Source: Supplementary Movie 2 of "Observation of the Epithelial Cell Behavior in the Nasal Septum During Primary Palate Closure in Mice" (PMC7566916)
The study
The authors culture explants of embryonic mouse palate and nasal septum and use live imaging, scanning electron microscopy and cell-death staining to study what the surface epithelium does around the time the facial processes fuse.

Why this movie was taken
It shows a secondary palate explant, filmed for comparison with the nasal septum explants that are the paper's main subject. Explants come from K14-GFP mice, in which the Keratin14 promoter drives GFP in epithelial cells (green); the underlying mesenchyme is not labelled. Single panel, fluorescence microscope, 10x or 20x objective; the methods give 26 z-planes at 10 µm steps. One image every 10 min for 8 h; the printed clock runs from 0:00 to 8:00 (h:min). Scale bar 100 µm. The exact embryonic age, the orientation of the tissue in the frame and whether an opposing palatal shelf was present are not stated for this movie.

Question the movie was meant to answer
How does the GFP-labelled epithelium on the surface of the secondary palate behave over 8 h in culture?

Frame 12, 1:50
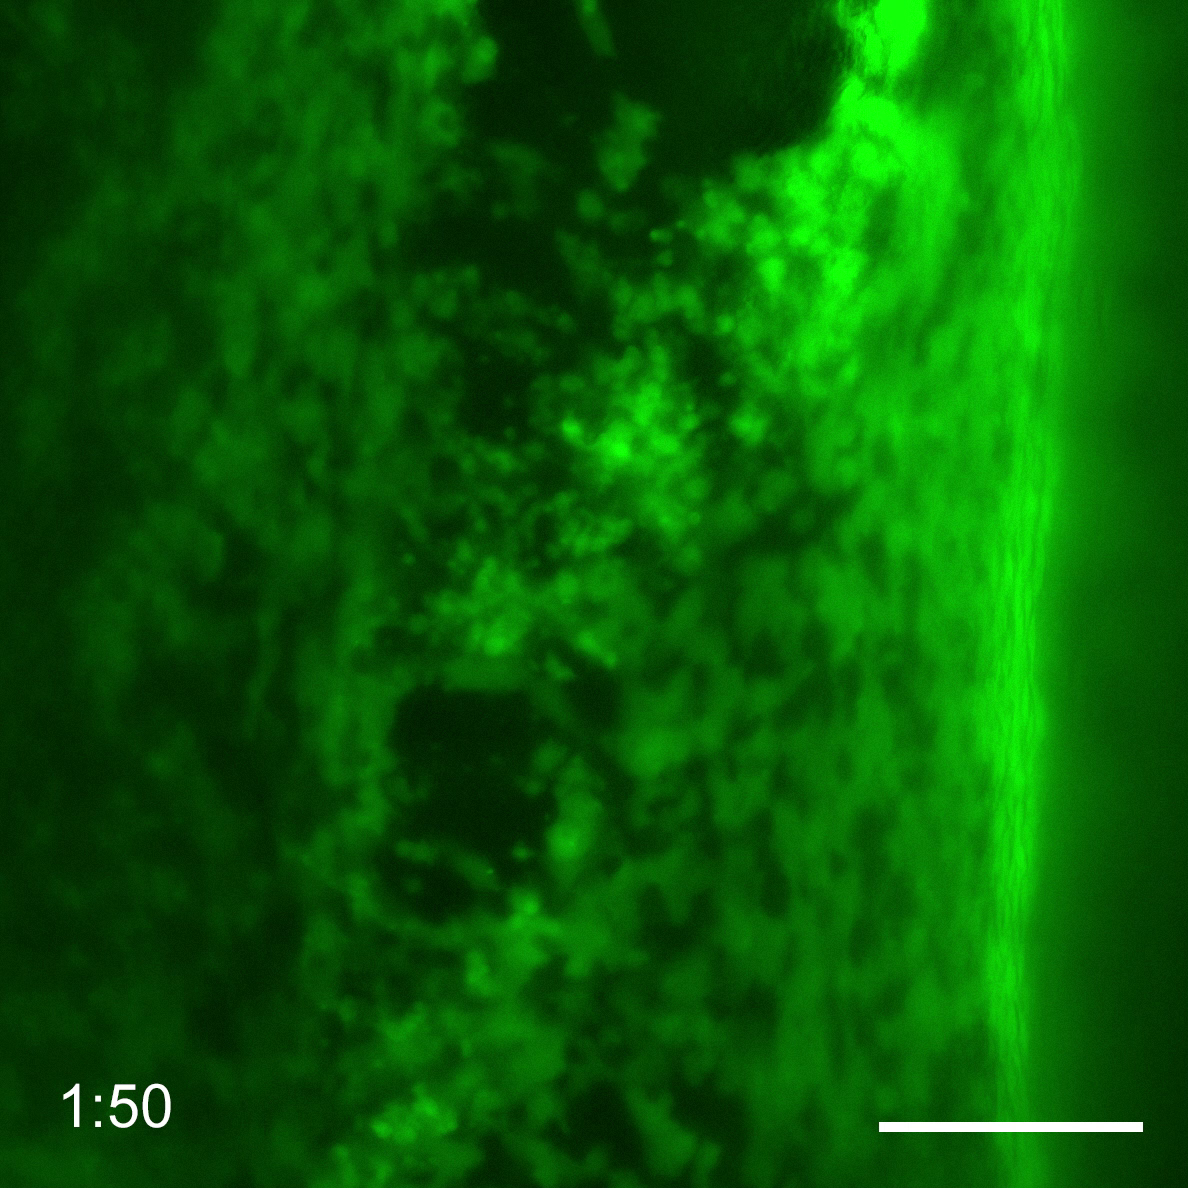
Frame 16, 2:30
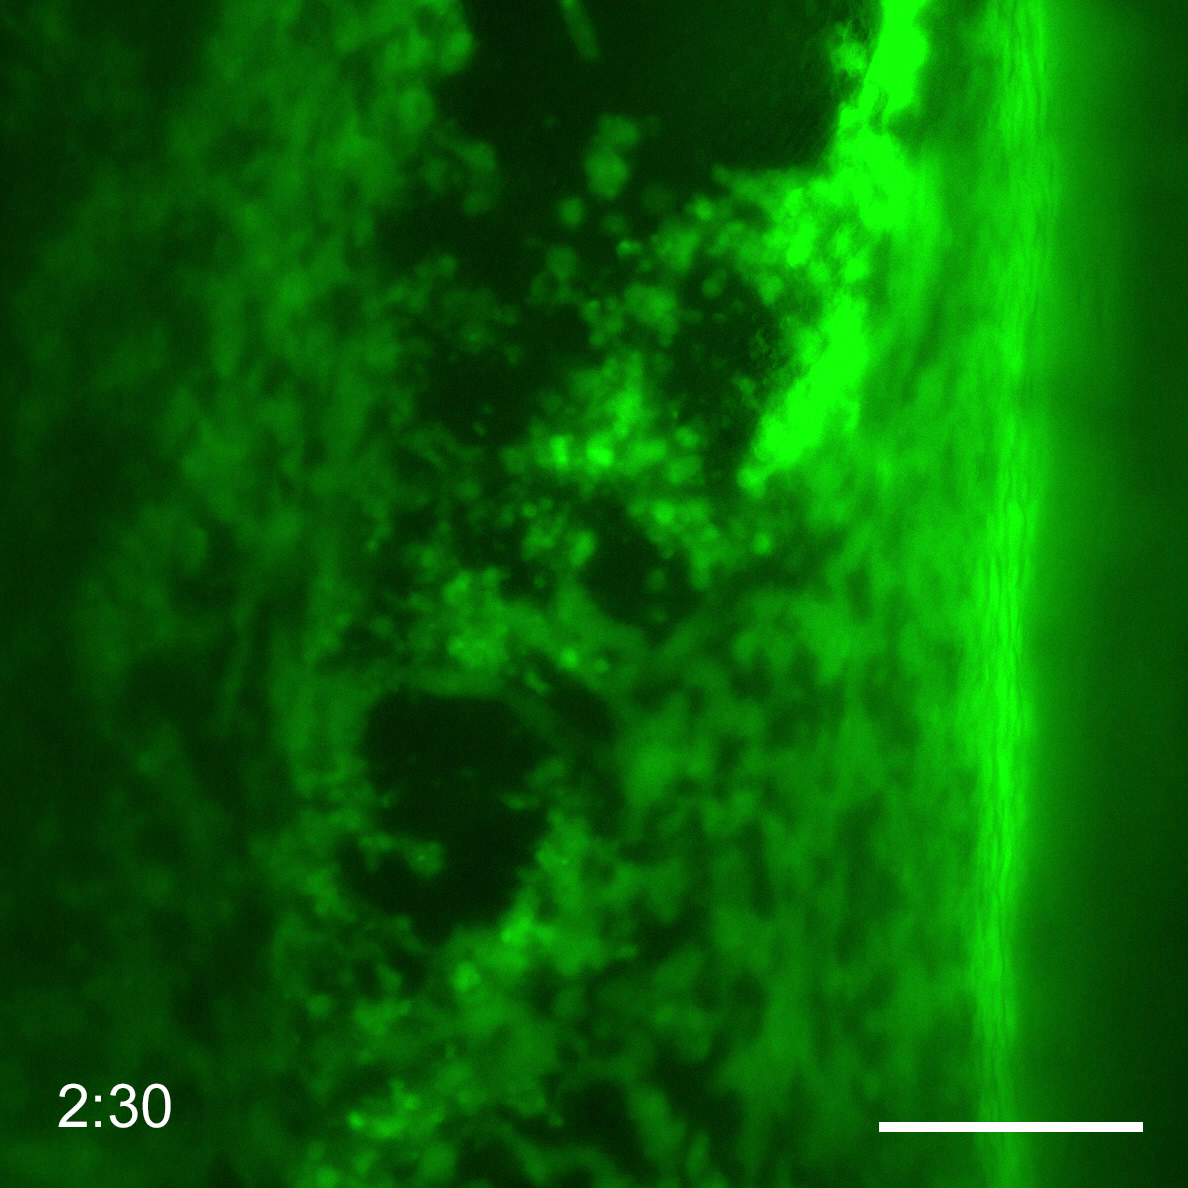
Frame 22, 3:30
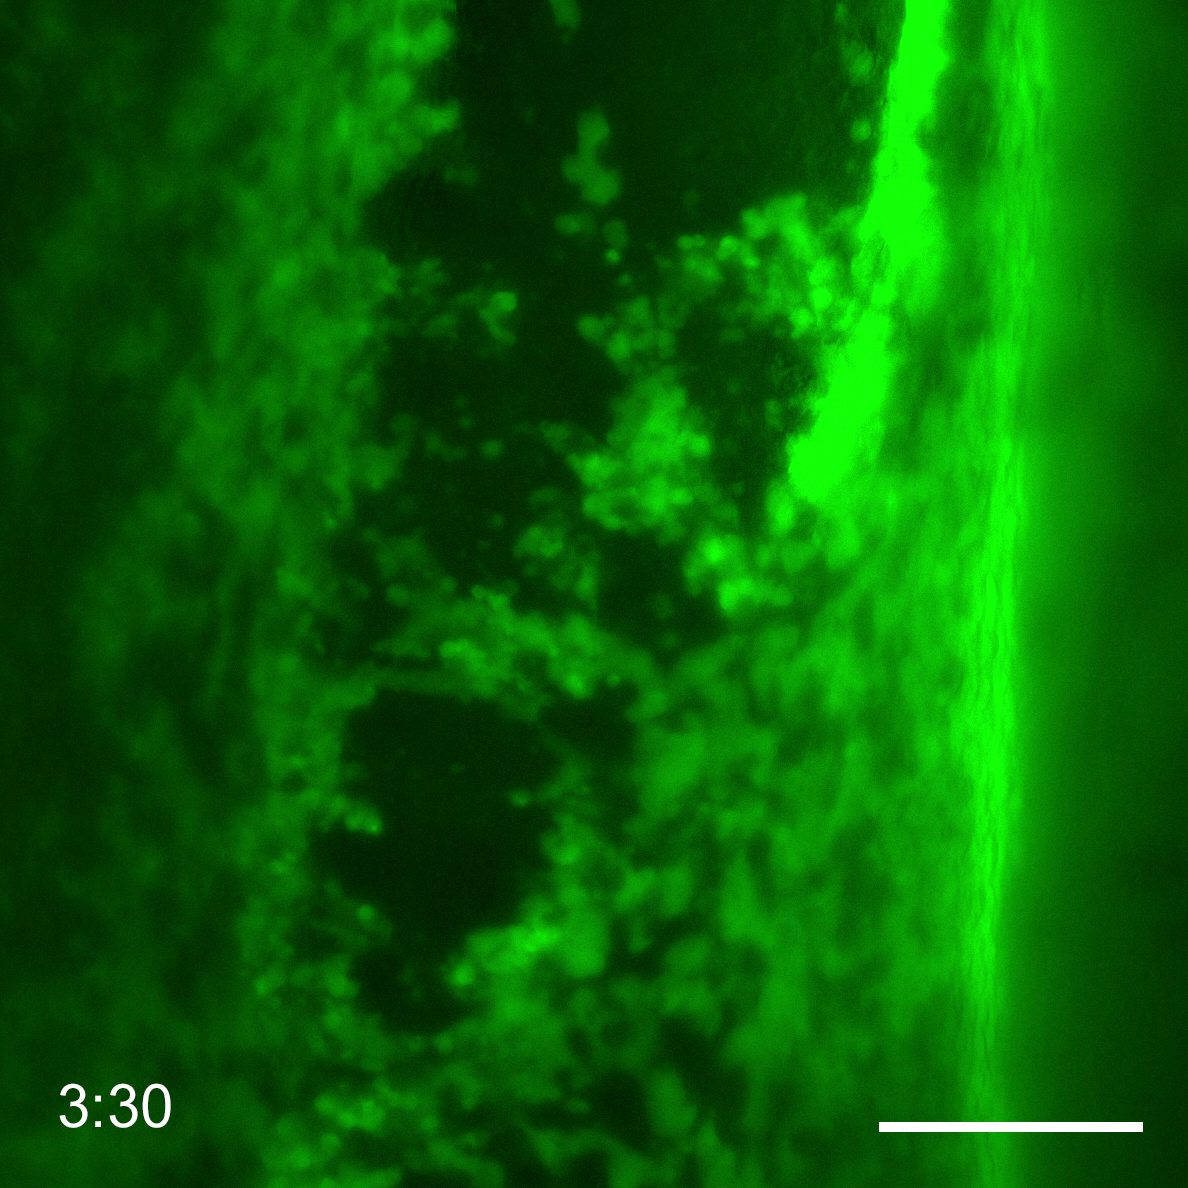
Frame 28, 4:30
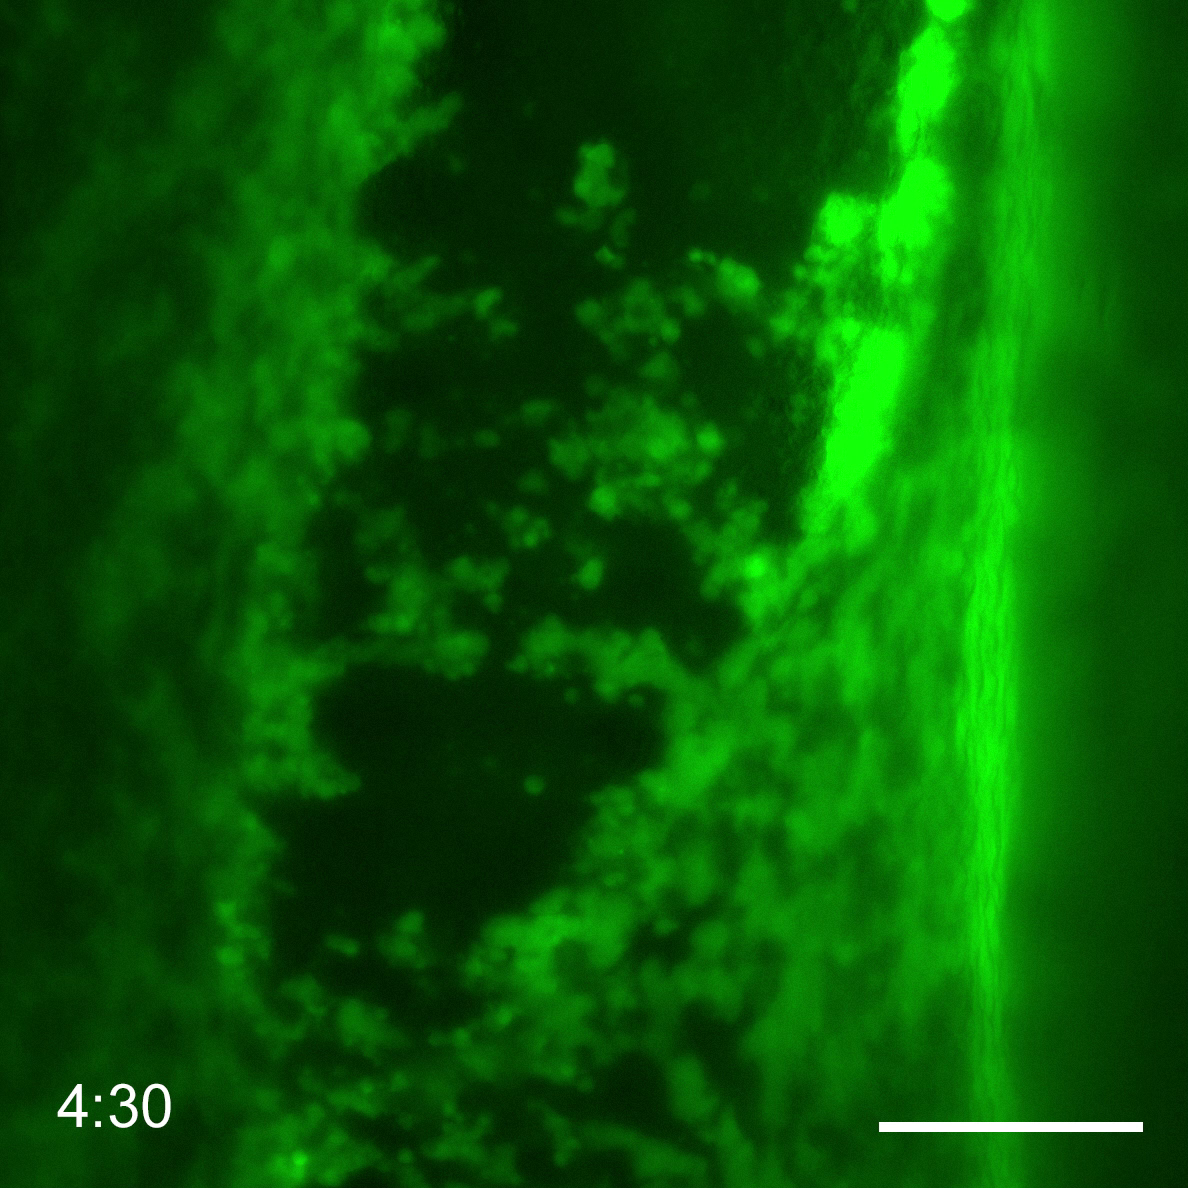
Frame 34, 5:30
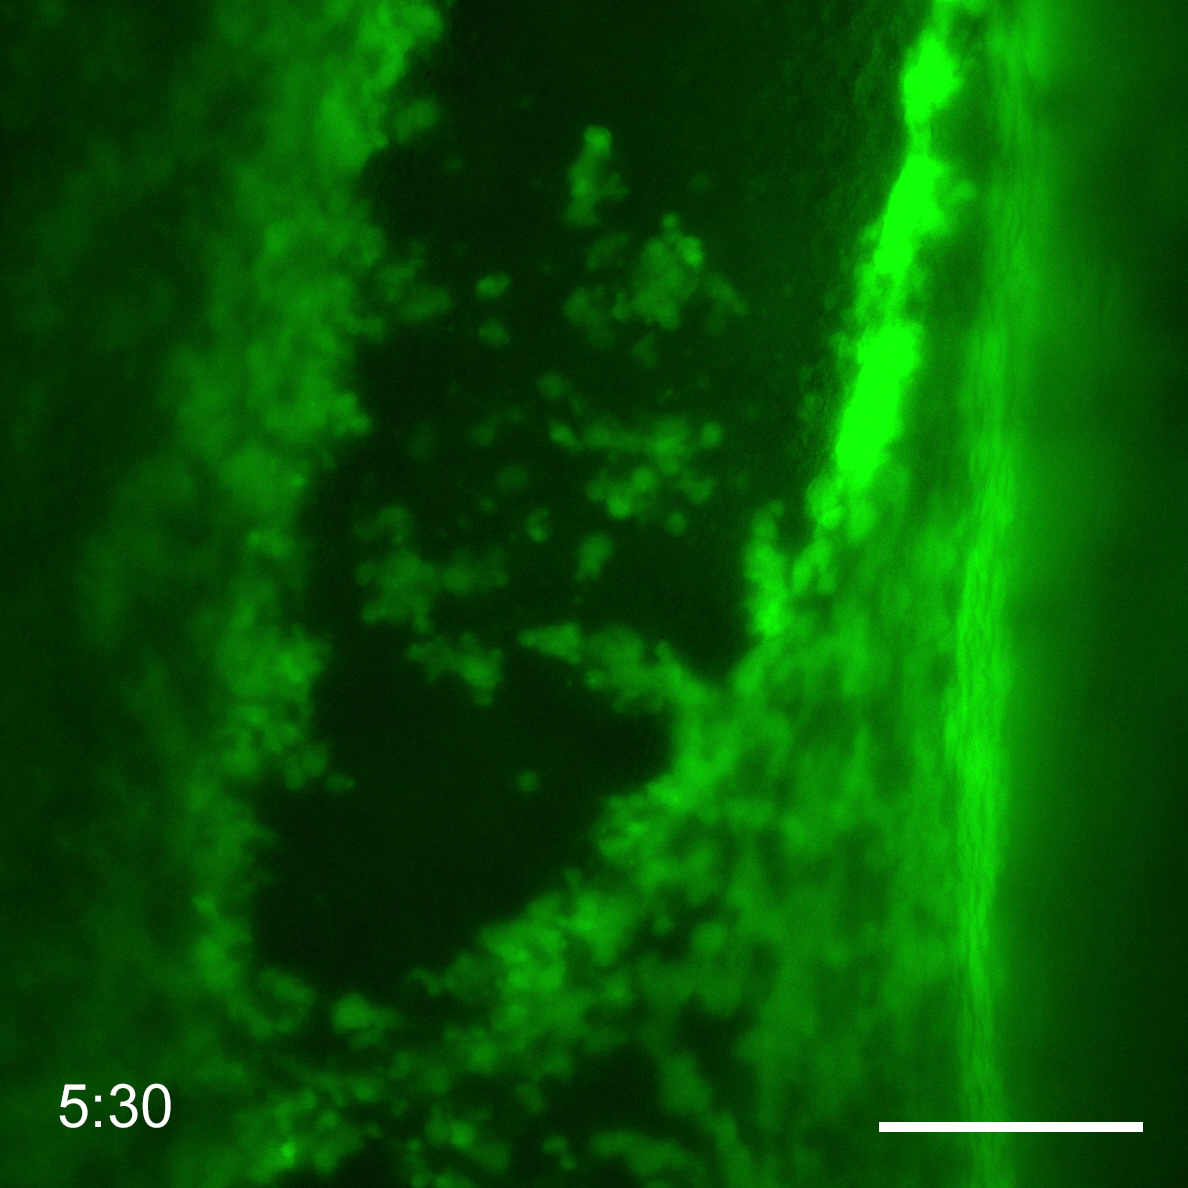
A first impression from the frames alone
The covering breaks up like a film that dewets: holes, a thick rim, thinning ligaments, then rounded islands. Frames show an ordered sequence. Holes open and merge (1:00-4:30). One free edge thickens into a dense ridge (2:10-3:30). Cell strands between the holes thin and break (4:00-5:30). The leftovers round up and slow down (5:30-8:00). Established: cell sheets can dewet when contractility and cell-cell cohesion outweigh grip on the substrate. Inference: palatal epithelium may be cleared as a collective loss of wetting rather than by cell-by-cell removal, which would also explain why no edge re-covers the gap. Culture damage with elastic recoil could look similar.

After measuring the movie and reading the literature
Palate skin opens holes, retracts and fragments
In one cultured piece of mouse palate filmed for eight hours, the skin layer opens holes that join up, pulls back to both sides and leaves clumps that mostly fade; this way of clearing the palate has been reported before, and the movie cannot show that it works like a liquid film pulling off a surface.

First, what cannot be tested: the cause. There is one explant, no marker of death, adhesion or contraction, and no second secondary-palate movie. The one early hole I checked for pulling before opening gave mixed flank motion.

What is seen is an epithelium that comes apart in an ordered way. Dark, GFP-free area in the centre rises from 12% to 62% of a fixed box, fastest at 3:20-4:00, and five holes become one between 4:00 and 4:40. At 2:00-4:00 tissue beside the gap moves outward faster than tissue further out in 10 of 10 rows on the left and 9 of 10 on the right. Drift alone would not do that, although both sides do drift together before 2:00. One strand between holes is cut at 4:10-4:50.

The rest of the claimed sequence is weaker. A bright ridge appears within 40 min on the right, then narrows from 35 to 21 um; a rim that collects material should widen. Saturation limits this, and there is evidence the other way: the left border is brighter than its interior in 9 of 9 bands, though in 8 of 9 it already was at 4:40, and the lower right border brightens along with its interior. Leftovers become modestly rounder (circularity 0.45 to 0.58), but 20 of 23 are dimmer at the end while a reference sheet stays bright. They look more like dissolving clumps than forming droplets.

The nearest paper I opened explains most of this. The same group filmed unpaired shelves of the same mice in 2019: gaps, mass outward migration, stranded cells losing GFP, no opening on the oral side and less exposure under a ROCK inhibitor. Later work in the fused seam shows breaks becoming trails and islands, dependent on actomyosin, and actin cables that appear to contract as the seam breaks. Collective clearance is therefore known. I put this reading at about 70%.

Dewetting remains an analogy, about one in ten. ROCK dependence does not separate it from migration, and loss of cell-cell cohesion points away from it. It has been modelled explicitly for smooth muscle sheets on glass, but in no palate paper found here. Some recoil is possible, since a gap is open in frame 1.

The source paper reports migration and exposure on the secondary palate, with no figure of this movie among those opened. Its nasal septum movie shows no open hole.

Verdict: real pattern in one explant, largely published explanation, physical mechanism unproven.

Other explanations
1. Active dewetting as the specific mechanism: about 12%. For: order of holes, merging and one strand break; modest rounding; brighter border in 9/9 left bands; ROCK dependence and oral-side sparing in print (two of the reader's refuters did not come true). Against: the measured right ridge narrows instead of growing; the left bright border was there in 8/9 bands at 4:40; 20/23 remnants fade; the published reading is loss of cell-cell cohesion. ROCK dependence does not separate dewetting from migration.
2. Culture damage or elastic recoil as main cause: about 10%; likely contributor at the top gap. For: gap at frame 1, abrupt ridge within 40 min. Against: opening speeds up over 3-4 h instead of starting fast and decaying; oral side spared in print.
3. Cell-by-cell death as main cause: about 5% for the sheet edges, likely for remnants. For: bright granules and round bodies from frame 1; fading. Against: near-edge tissue moves outward in 19 of 20 sites relative to the far sheet. Whether death starts a hole cannot be told: flank motion at the one early hole was inconsistent.
4. Stretching by growing mesenchyme: possible contributor (discussed in PMC6562562); about 3% as sole cause, since the far sheets are nearly still at 2:00-4:00.
5. Drift, focus, bleaching: rejected as the cause of 2:00-4:00 opening. Saturation or an out-of-plane fold could still shape the ridge.

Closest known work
NEAREST, opened: PMC6562562 (Aoyama 2019). Same group, K14-GFP mice, unpaired secondary palate, live imaging. Same: gaps, bulging, mass outward migration with clear boundary, residual dissociating cells that lose GFP; also ROCK inhibition and oral-surface control. Left as new: only the description of hole merging, one strand break, a local ridge that narrows and modest rounding in one explant, plus the untested word dewetting.
PMC9188751 (2022, opened in passages): in the fused seam small breaks enlarge into trails that break into islands, which die or rejoin the surface; needs actomyosin. Same order; buried seam between two shelves.
PMC4388528 (Kim 2015, opened in passages): actin cables appear to contract as the seam breaks into islands; blebbistatin blocks breakage.
PMC10008632 (2023, opened in passages): smooth muscle sheets on glass, contractility opens a hole, sheet retracts, clusters round; modelled as brittle fracture then active dewetting. Other tissue.
PMC7566916: source paper, opened. Douezan 2012 and Perez-Gonzalez 2019 (cell-sheet dewetting, active wetting) seen only as citations, not opened.

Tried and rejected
Drift or rigid shrinkage for 2:00-4:00, although common leftward drift exists before 2:00. Bleaching. Rounding as a threshold effect (not fully settled because the threshold also changes which pieces are counted). Growing rim: the right ridge narrows, but bright borders elsewhere weaken my earlier statement that brightening is confined to one place. Signal conservation: not testable. Pulling before hole opening: inconclusive, one hole. Tracker failures: ridge rows in a check started inside an island; pre-2:00 edge positions in a check sit on the island; right edges in a check sit on islands in several bands and were not counted; two left bands hit the search limit at 3:00 or 4:00, so left edges were compared from 4:40. Top and middle hole seeds in a check failed. First PIV crashed. Search in a check found nothing relevant.

